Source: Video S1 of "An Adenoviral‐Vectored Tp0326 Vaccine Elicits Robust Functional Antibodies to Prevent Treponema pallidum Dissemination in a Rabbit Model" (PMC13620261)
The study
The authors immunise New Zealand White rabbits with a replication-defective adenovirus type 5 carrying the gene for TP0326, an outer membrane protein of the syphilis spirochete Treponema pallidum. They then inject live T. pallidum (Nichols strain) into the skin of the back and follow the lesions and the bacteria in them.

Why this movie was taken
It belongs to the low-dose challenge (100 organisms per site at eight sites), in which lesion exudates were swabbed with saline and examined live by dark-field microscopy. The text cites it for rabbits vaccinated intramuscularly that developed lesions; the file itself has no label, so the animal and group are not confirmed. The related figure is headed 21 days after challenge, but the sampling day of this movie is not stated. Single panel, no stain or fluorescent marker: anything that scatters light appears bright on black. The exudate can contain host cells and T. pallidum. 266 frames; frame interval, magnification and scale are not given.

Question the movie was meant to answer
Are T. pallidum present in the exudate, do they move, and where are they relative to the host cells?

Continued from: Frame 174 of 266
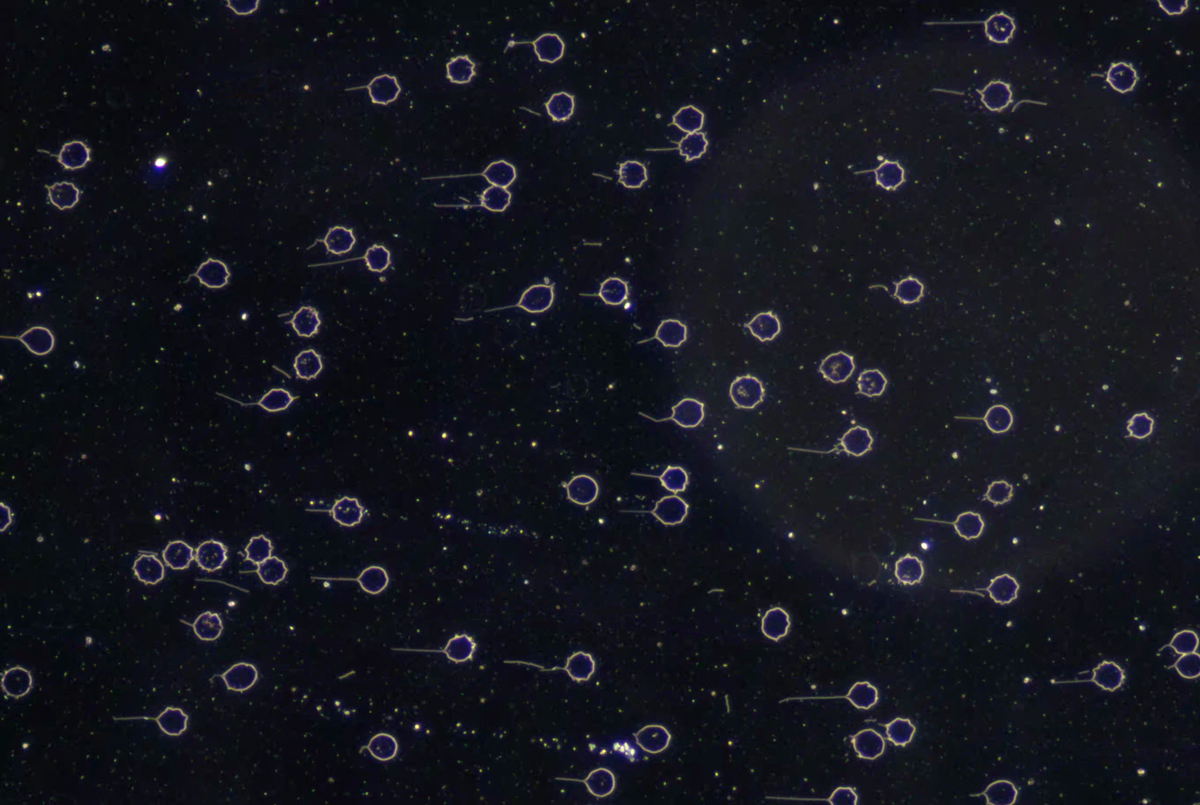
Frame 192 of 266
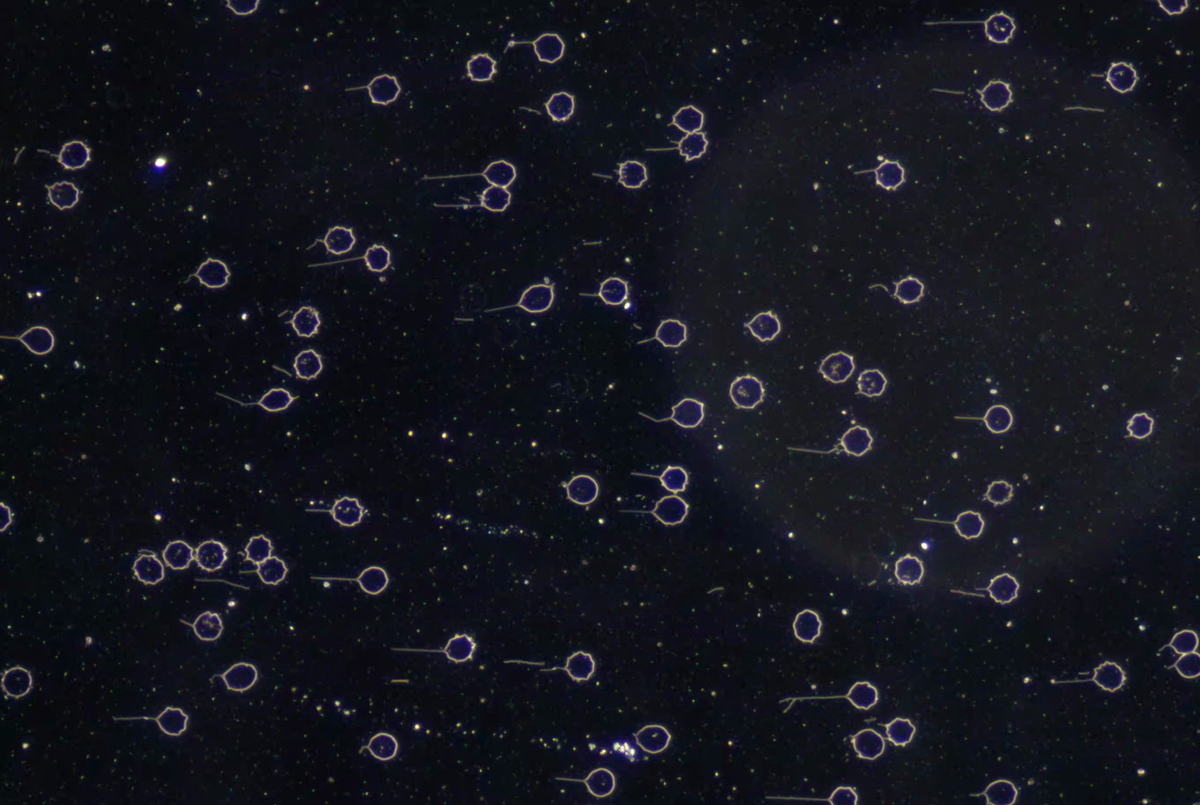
The current now brings the second probable *T. pallidum* to an anchored cell's thread. The filament starts straight and across the flow, curves, then leans until one end overlaps the thread's distal, upstream end. It is still moving, perhaps more slowly at the last step, and the tether is not displaced, so adhesion and crossing at a different depth both remain possible; only arrest here would favour binding.

The first filament opens from an arch to nearly straight, and the third turns from oblique to along the flow. All three again travel clearly farther than the two drifting cells I can follow, one of which lags the other, so passive transport still suffices. A fourth, bent filament has appeared at the upstream edge.

The short fixed filament keeps switching between arched and slanted with no drifting cell close by, which makes disturbance by that cell an unlikely cause. The longer filament pinned upstream of an anchored cell swings its free end back and straightens. Such reversible bending fits live, attached treponemes, but thermal motion or flow fluctuation is not excluded.

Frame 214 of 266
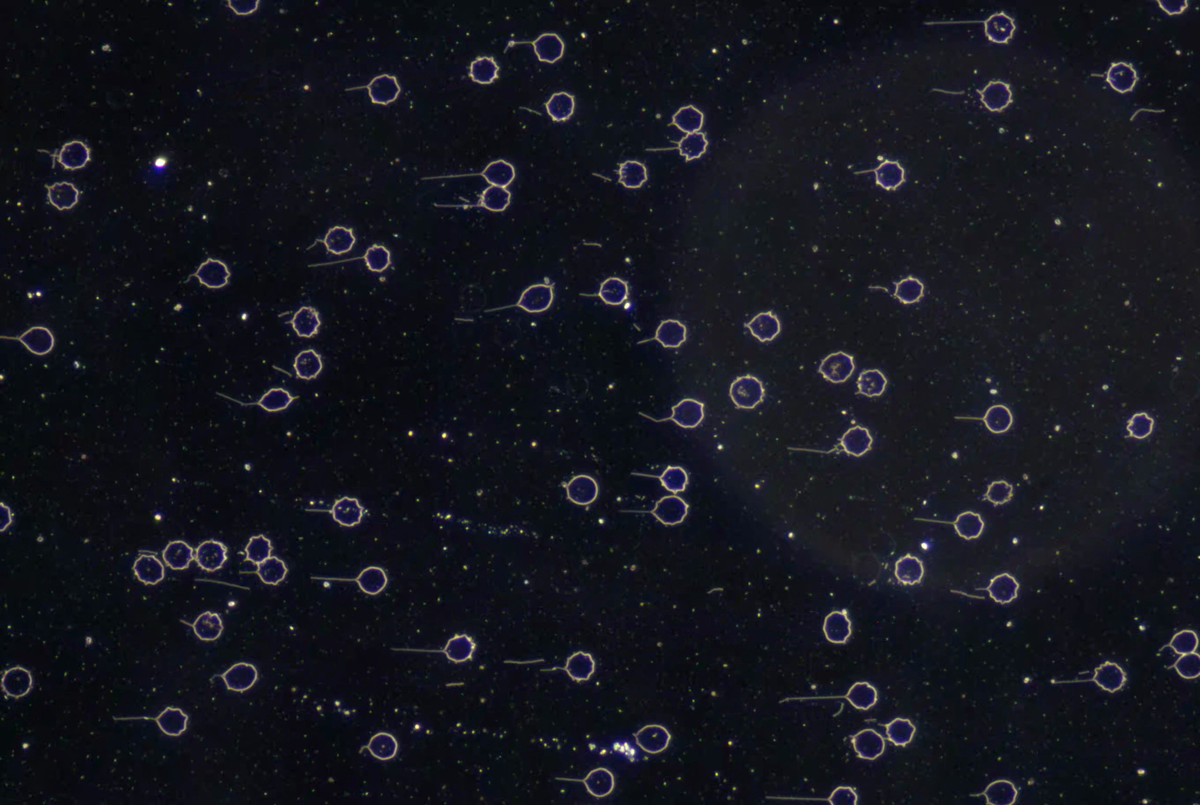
One of the two remaining drifting cells stops. The crenated cell that had earlier brushed past an anchored neighbour slows within a few frames after about frame 193 and then holds its place, although the central cell keeps moving and no cell lies against it. It has probably stuck to the glass; no thread is visible on it, so a bacterial mooring need not be involved.

The current carries the second probable *T. pallidum* along the anchored host cell's thread instead of leaving it bound there. The filament moves from the thread's upstream end to near the cell margin and outpaces the central cell by about 1.7 times. The tether is not displaced, so the overlap looks like crossing or, at most, brief contact.

The first filament travels about twice as far as the central cell and ends hooked; the third keeps nearly the same pace. The bent newcomer crosses another anchored cell's thread and reaches that cell's upstream margin, where only arrest would suggest binding.

Some fixed filaments change shape: one goes from wavy to nearly straight, and the short one still varies, while taut threads hold still. Their bending is not in step, which argues against a shared flow fluctuation and would fit live treponemes or thermally moved free ends.

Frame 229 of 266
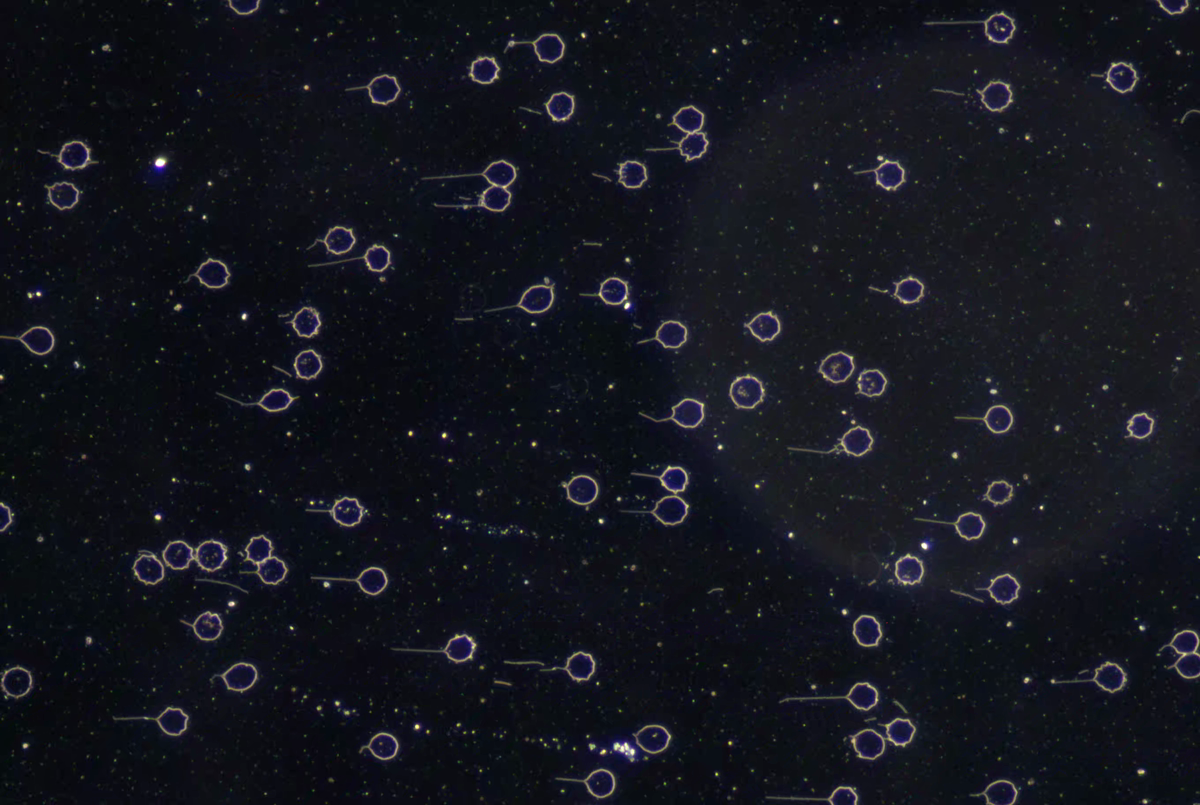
The current now clears the second probable *T. pallidum* from the anchored host cell it was passing. The filament turns and travels about twice as far as the drifting central cell, ending curved beside the upstream margin of the next anchored cell, so its earlier contact was not lasting adhesion. The bent newcomer also appears to pass its anchored cell, since a short filament now projects from that cell's downstream side. The third moves about 1.5 times as far as the central cell, while the first, still curved, starts to leave the field; all this fits passive transport.

The central cell's bright surface point shifts toward its upstream side, again supporting rolling.

Some fixed filaments keep bending. One beside the host-cell cluster bows slightly. Another, just upstream of an anchored cell, swings its downstream end from one side to the other by about a tenth of a cell diameter while its upstream end stays pinned. That end is free and separate from the cell's own short stub, so this is a filament held to the glass, such as a treponeme, rather than that cell's tether. The short fixed filament changes little, so active motility remains unproven.

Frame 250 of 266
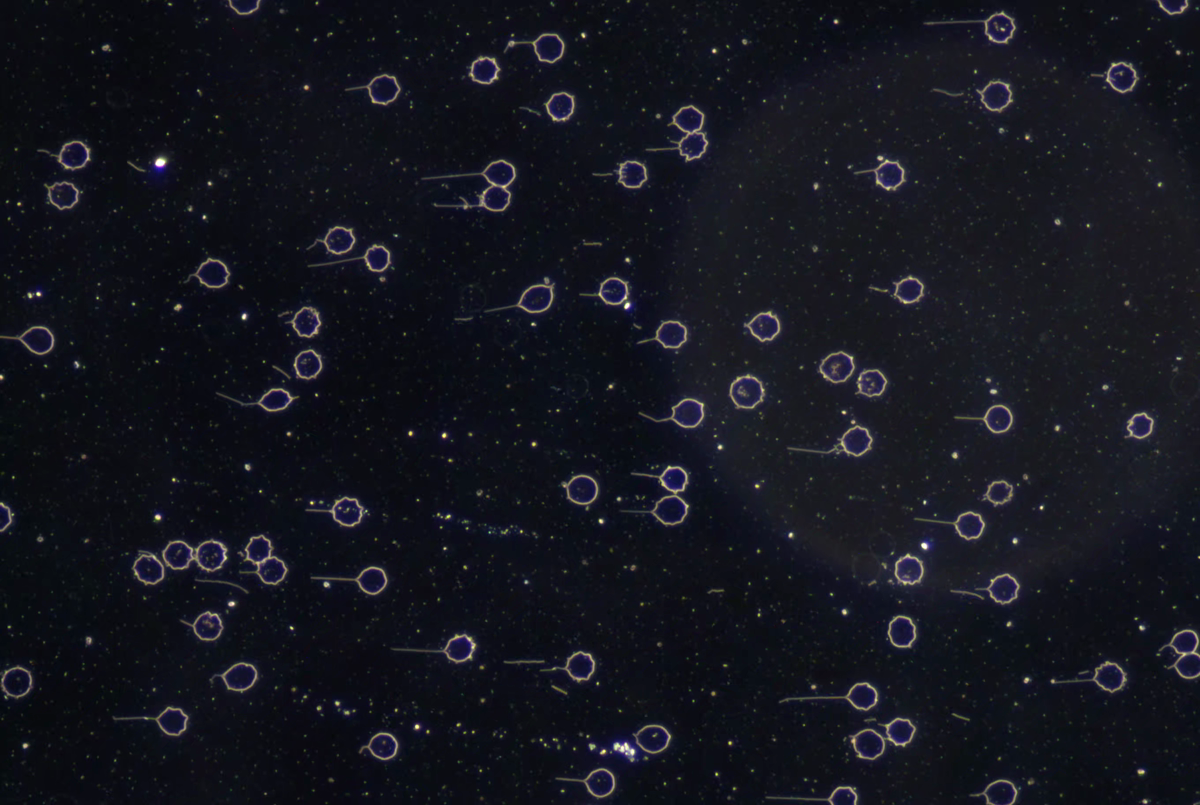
The current now carries the bent newcomer off the host cell it was passing: the short filament that projected from that cell's downstream side is replaced by a separate filament farther along the flow. This is probably the same *T. pallidum* candidate, so it too gained no lasting hold on the cell.

The second and third filaments each travel roughly 1.6 times as far as the drifting central cell. The second opens from an arc to nearly straight, while the third turns from along the flow to oblique. The first has left the field. None shows progress that the current could not supply.

The bending of held filaments is still the better hint of life. The short fixed one alternates again between slanted and arched without moving off, and threads beside two anchored cells go from nearly straight to curved, while another straightens toward its cell. Many long tethers stay still, perhaps because tension keeps them taut. Attached, flexing treponemes would fit, but thermal bending of slack filaments remains possible.

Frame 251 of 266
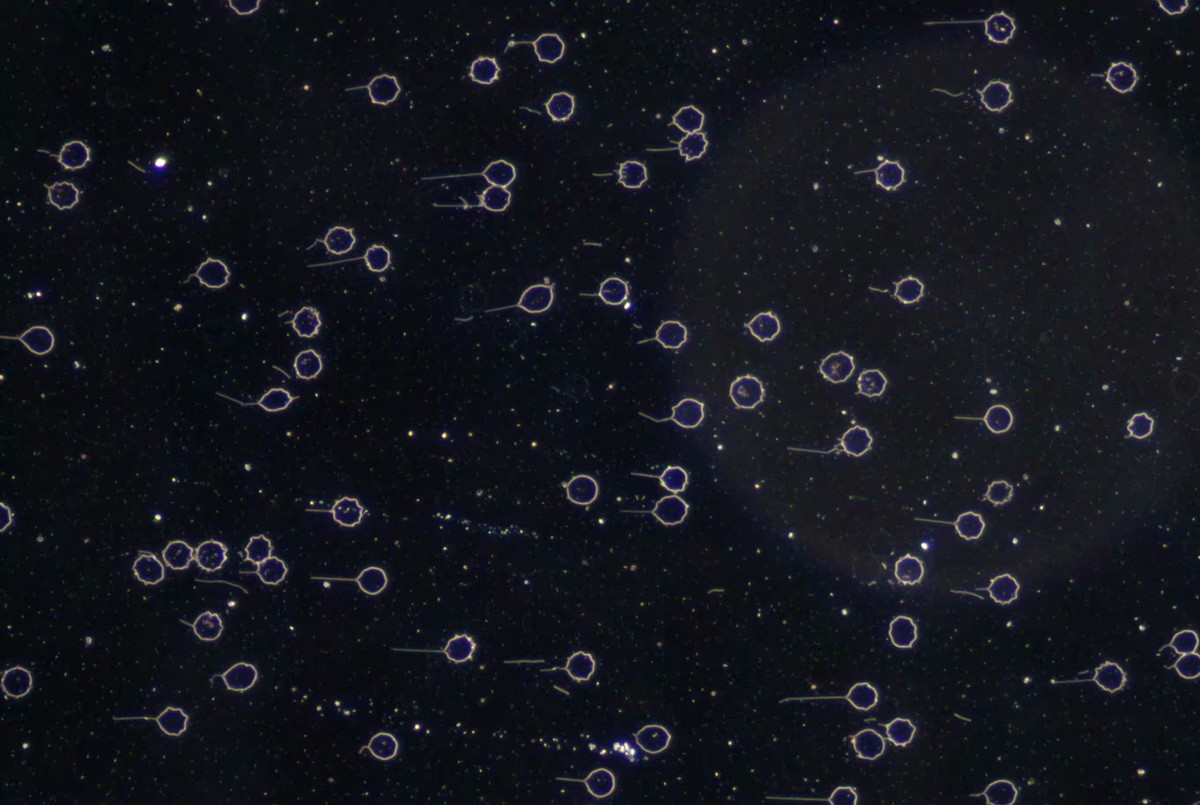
The exudate does not visibly change over this single frame step: the anchored host cells keep their positions and shapes, their long threads stay taut, and the loose filaments advance downstream only slightly, as the current would carry them.

The short fixed filaments, including the one beside the host-cell cluster and those near individual anchored cells, differ by no more than frame-to-frame flicker. Their bending therefore builds up over several frames and shows no large, abrupt flex here. That neither supports nor excludes live, attached *T. pallidum*. Treponemes are known to rotate and flex, but the frame interval is not given, so the bending rate cannot be compared with known motility, and one step is too short to separate active flexing from thermal motion.

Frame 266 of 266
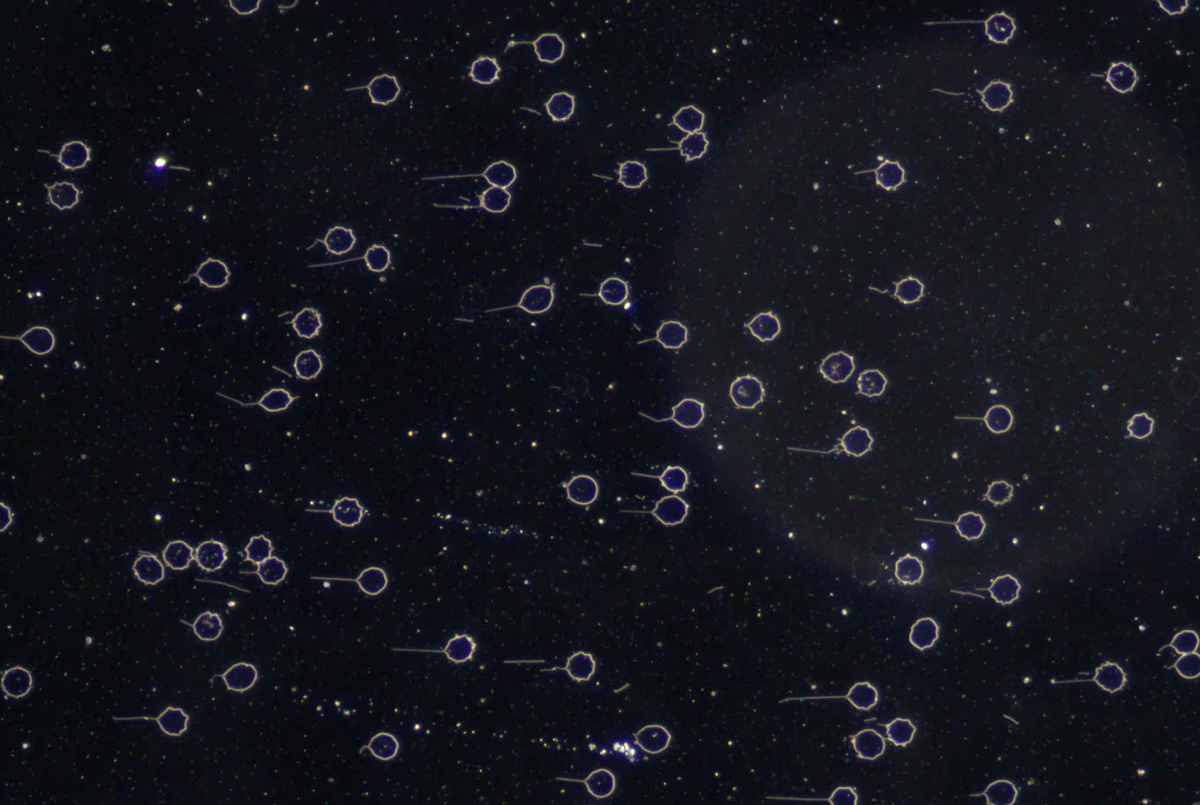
The exudate ends as a flowing suspension: loose filaments travel with the current while anchored host cells and their long threads hold still. The bent newcomer passes a bright particle without sticking and straightens. Like the two probable *T. pallidum* farther downstream, it travels about two to three times as far as the drifting central cell, whose oval outline turns as if rolling. One downstream filament reverses its tilt; the other tilts one way and back. Tumbling in shear could produce this, although cell-body rotation could contribute.

Fixed filaments again bend individually. The one beside the host-cell cluster straightens from a curve, a wavy thread near another anchored cell flattens, and the short fixed one still alternates between arch and slant.

Overall, the movie supports probable treponemes both free and held near cells or glass, with no free-filament encounter followed here ending in lasting adhesion. The bending filaments are pinned at their upstream ends and free at the other, with no regular rhythm, so their motion is compatible with live bacteria but no stronger evidence than thermal bending would give. Swimming is not shown, and many long threads may still be membrane tethers.

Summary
The lesion exudate is a flowing suspension. Anchored host cells, probably mostly erythrocytes and many of them crenated, resist the current while loose cells and possible *T. pallidum* filaments travel with it. Many anchored cells carry threads pointing upstream, as moorings under tension would. One lemon-shaped cell loses its downstream connection between frames 19 and 20, rounds up, and swings into line with the flow over the next hundred frames or more, while its upstream thread shortens by about a quarter with its far end fixed. On another cell a short thread lets go between frames 147 and 148 and stays on the glass without retracting.

Free filaments usually outpace drifting cells about twofold. The first catches on a fixed particle by about frame 100, is folded into a hairpin round it, slips off by about 126, reaches an anchored cell by 155 and passes it by 174. The second passes one cell at about 18-34 and another between about 192 and 229; a newcomer does likewise between about 200 and 240. None remained bound. Several fixed filaments, pinned at their upstream ends, bend irregularly and out of step throughout, while most long threads stay taut.

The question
Partly answered. Thin, flexible filaments are present, so *T. pallidum* is probable. The first is about one and a half cell diameters long, near 10 µm if these are rabbit red cells, within treponemal range; the other travelling filaments are nearer 4-5 µm, short for a treponeme. Without resolved coils, a scale or a specific label their identity is not proven. *T. pallidum* is known to be flexible in dark-field [PMC6020297].

They move, but flow, shear and snagging explain the travel and the bending of free filaments, so swimming is not shown. Bending of fixed filaments, seen from the first frames to the last, fits live bacteria or thermal motion of a free end equally well.

Candidates lie free in the fluid, fixed near the glass, and against host cells in passing. Stable cell association depends on whether the threads are bacteria. Vaccine effect cannot be judged here.

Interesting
1. The threads may be of two kinds. The lemon cell's thread shortens after the opposing pull is lost, as an elastic membrane tether would; red cells stuck to glass in shear flow are known to form such tethers [PMC8228733]. The thread released between frames 147 and 148 keeps its place and waves at its free end, as a separate filament such as a treponeme would. Shortening could also be a cell sliding along a filament. Labelling treponemes and host membrane separately, with uninfected exudate as a control, would distinguish them.

2. A crenated drifting cell stops within a few frames after about frame 193 and stays put to the end, although the central cell keeps moving. It probably adhered to the glass; no thread is visible, so a bacterial mooring is speculative. Varying flow and coating the glass, with and without treponemes, would test this.

3. Short fixed filaments swing about a pinned upstream end, irregularly and out of step, while taut threads stay still. This could reflect live flagellar activity in slack, attached bacteria, or only thermal bending. Confidence in activity is low. Stopping the flow, imaging at a known high frame rate, and comparing live with killed or flagellum-inhibited treponemes would separate the two.

